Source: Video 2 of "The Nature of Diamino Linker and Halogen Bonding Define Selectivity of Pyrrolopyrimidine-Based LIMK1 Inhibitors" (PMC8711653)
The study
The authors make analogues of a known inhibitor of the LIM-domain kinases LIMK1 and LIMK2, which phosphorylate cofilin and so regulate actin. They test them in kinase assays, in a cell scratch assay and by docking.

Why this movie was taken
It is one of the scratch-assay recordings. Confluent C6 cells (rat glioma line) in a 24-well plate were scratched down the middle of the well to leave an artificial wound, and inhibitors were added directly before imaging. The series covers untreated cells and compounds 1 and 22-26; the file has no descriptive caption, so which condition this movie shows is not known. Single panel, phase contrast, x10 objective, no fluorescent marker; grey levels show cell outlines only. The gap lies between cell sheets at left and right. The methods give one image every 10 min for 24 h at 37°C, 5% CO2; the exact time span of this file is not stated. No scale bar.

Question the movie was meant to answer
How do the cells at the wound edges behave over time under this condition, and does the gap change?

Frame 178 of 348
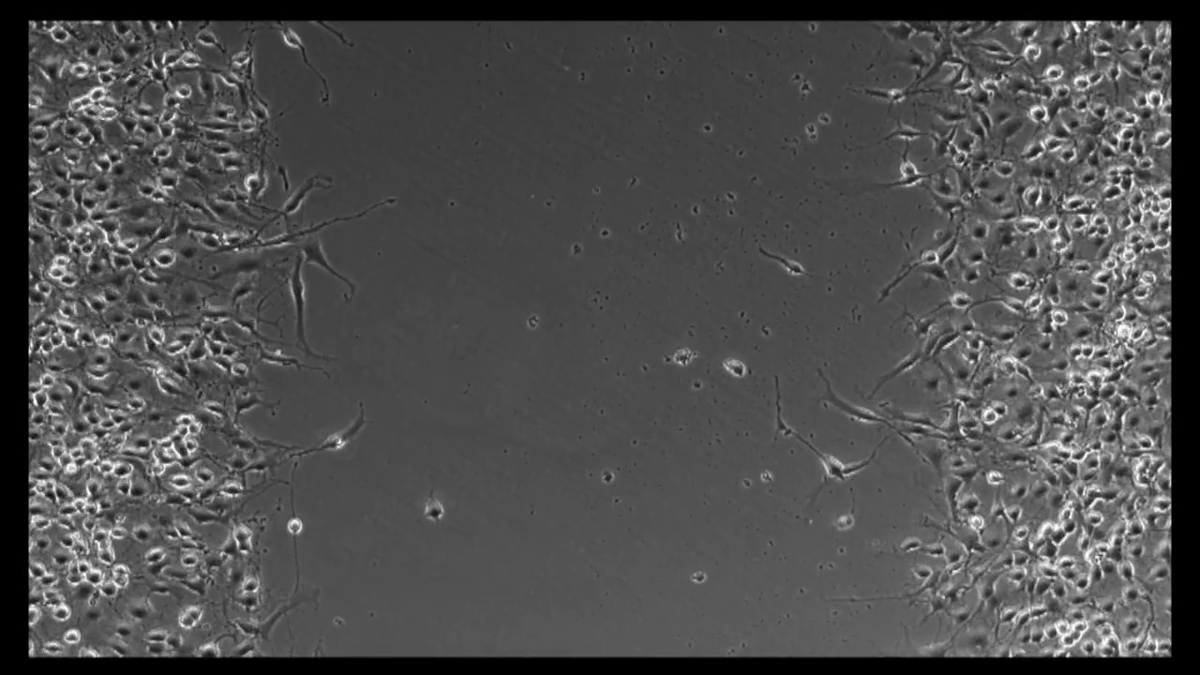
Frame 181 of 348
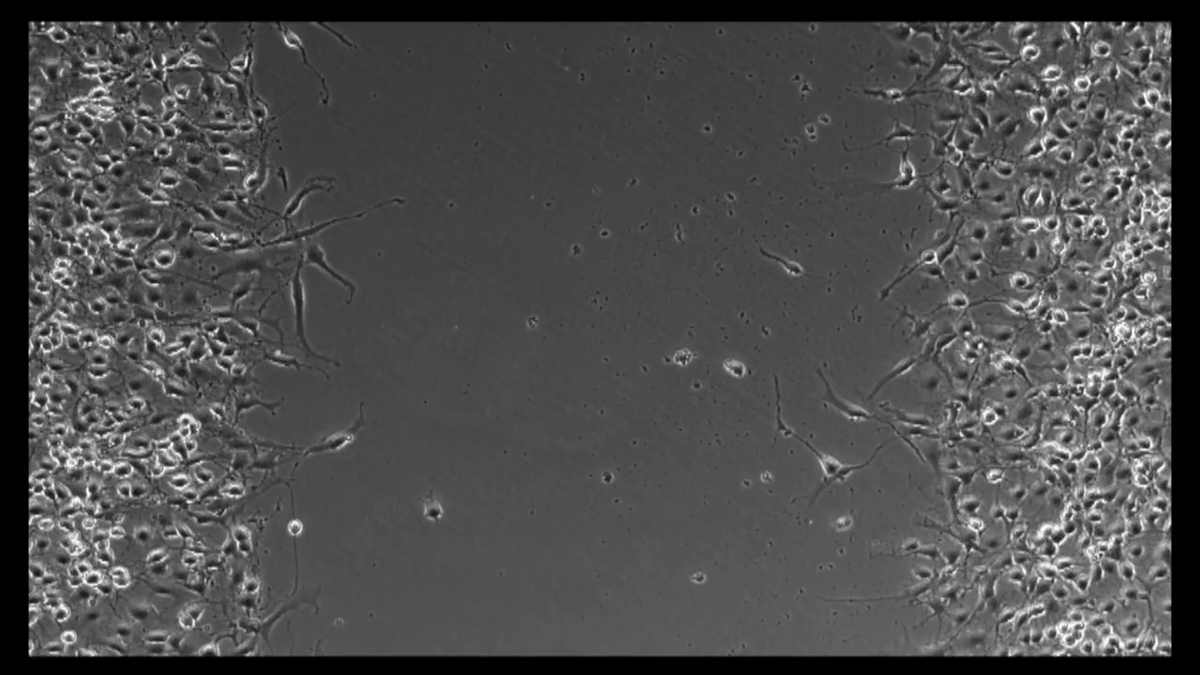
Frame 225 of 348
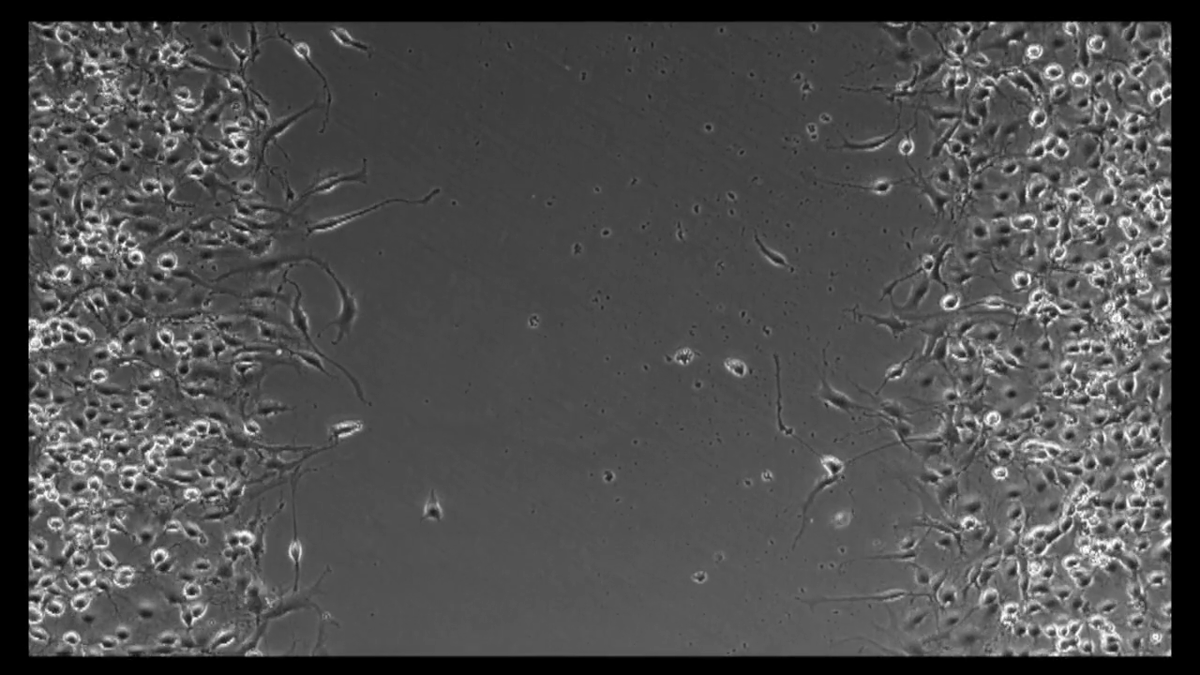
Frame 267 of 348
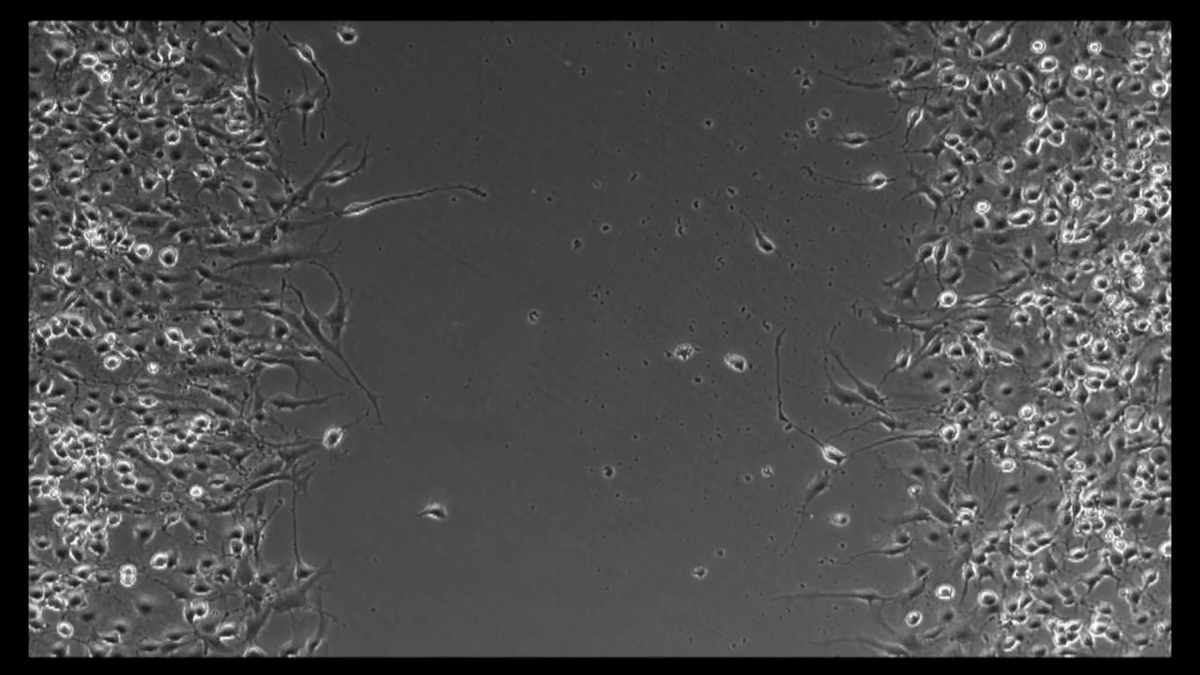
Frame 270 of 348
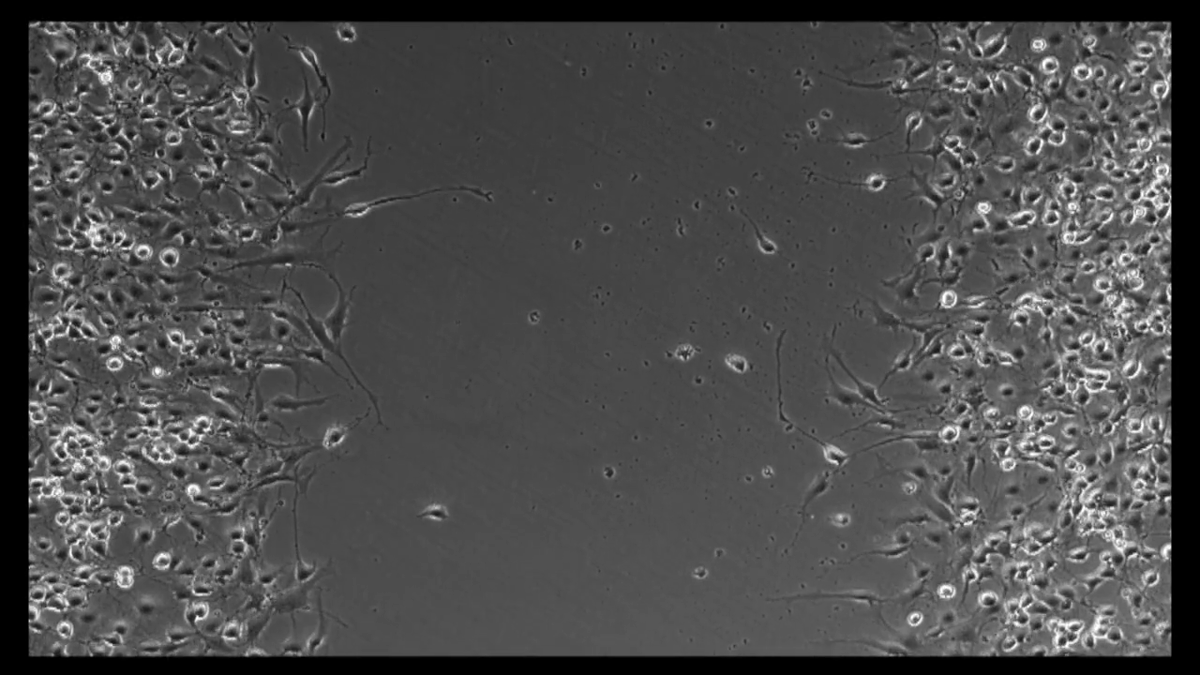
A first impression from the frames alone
One cell stays round for about 100 frames, then becomes two-lobed: possible delayed mitosis. Seen: a bright, smooth round cell holds nearly the same place in every sampled frame from 178 to 278 and looks two-lobed by 288-298. The notes mention only its late lobing. With 145 distinct images at 10 min each, this is roughly 7 h of rounding, far longer than the roughly one-hour mitosis usual in cultured mammalian cells. Inference: a mitotic delay or failing cytokinesis fits. LIMK has known roles in mitotic actin and spindle organisation, and some LIMK inhibitors affect microtubules, so this could be an anti-mitotic clue in a migration assay. A weakly attached or dying cell, or a second cell moving alongside, remains possible.

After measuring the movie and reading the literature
Long-rounded cell shows no delayed division
One glioma cell in a scratch wound stays round for about 20 hours without dividing, and its apparent second lobe is a neighbouring cell that moves up against it, so nothing seen points to a delayed division, although no DNA marker was imaged to settle its state.

No chromatin, tubulin, viability or adhesion marker was imaged, so whether this cell was in mitosis cannot be tested directly. What can be tested is whether it divided or became two-lobed; it did neither.

The file spreads 145 real images, at 10 min each, over 348 frames. One round, phase-bright cell holds its place in every image over the reported interval, with a median step of 2 px. A separate ring detector recovers it from frame 107 to 328, although a stricter pass missed it. By eye it is round from about frame 50 to 335, roughly 20 h; the earliest part is in a crowded area and less certain.

The second lobe is a neighbour. A dark-bodied cell lies above the round one from about frame 205-210, its dark spot 16-21 px away. It closes to 10-13 px by frame 275-289 and rounds up around 316-325, giving the figure-of-eight. The round cell shows no furrow and yields no daughters. At the end it turns ragged beside a thin process.

One nearby cell rounds at about frame 47-52 and splits at frame 64, in roughly 50-70 min. That shows a split is visible here and that at least one cell divided promptly; it is a single control. Four of four other bright round cells that I enlarged lost their halo abruptly without a visible split, probably by dying.

Of five other movies tested, three show a clear in-sheet cell round for about 6 h or more, and one (Video4, about 15 h) exceeds the reported 8.5 h. Against a purely ordinary reading, automated tracks of 7 h or more are most numerous in this movie: 8, against 6, 0, 4, 2 and 3. Those counts contain errors and the sheets differ in density, so they neither prove nor exclude a compound effect on rounding.

My best reading is a non-mitotic, weakly attached or ailing cell touched by a neighbour (about 80%, inferred). Mitotic arrest with slippage remains possible (about 10%).

By eye the movie matches Figure 3A's compound 22. The paper reports migration only. Long, reversible rounding of C6 cells under another kinase inhibitor is published (PMC4182637), and spindle defects under LIMK inhibitors are known (PMC4770715; PMC3958508). This one cell adds no evidence for an anti-mitotic effect. A histone reporter with a viability dye in matched wells would settle it.

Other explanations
1) Prolonged mitotic arrest, perhaps with slippage at f337-347 (about 10%). For: round and rimmed; LIMK inhibitors disturb spindles (PMC4770715, PMC3958508); more long tracks in Video2. Against: no furrow or daughters in about 20 h; 1 neighbour divides in about an hour; target is about 15 px across, no larger than that neighbour before division (areas about 180 against 180-222 px). Not excluded without a chromatin marker. 2) Failing cytokinesis at f288-298 (under 2%). Against: the lobe is a traced neighbour. 3) Different cells in turn at the spot (about 3% for f107-328, higher before). Against: continuous small-step track. 4) Compound-driven rounding through LIMK/cofilin, as a cause compatible with the best explanation (about 35%, untested). For: apparent compound 22; long tracks most numerous in Video2 and Video1. Against: many round cells already at frame 1, clear long rounds in Videos 4 and 7, and unequal density and unlabelled conditions.

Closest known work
PMC4182637 (opened) is nearest: the kinase inhibitor MAZ51 rounds C6 cells for up to 24 h, reversibly, without significant death, and its authors leave open whether this is mitotic rounding. Same cell line and long rounding; differs in compound and in that virtually all cells rounded. PMC4770715 (opened): a LIMK inhibitor disrupts spindles in fixed A549 cells; same target class, but direct mitotic staining. PMC3958508 (opened in part): ROCK and LIMK inhibition fragments centrosomes and hyper-stabilises spindles. Left as new: only one unexplained long-rounded cell in this movie, with no new principle.

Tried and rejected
Failed cytokinesis: rejected by following the neighbour. Identity swap: made unlikely by image-by-image tracking. The strict linking pass missed the target and was set aside. Search for more control divisions among short bright tracks: of 4 enlarged, 0 split, so the control remains 1 division. My earlier claim that long rounds of this kind occur in Videos 1, 3 and 7 was narrowed after viewing them: Video3 fails the 6 h mark, and the Video1 track over f108-348 changes appearance after about f121 and is probably not one intact cell. A compound comparison was rejected: densities differ, conditions are unlabelled and there is one field each.

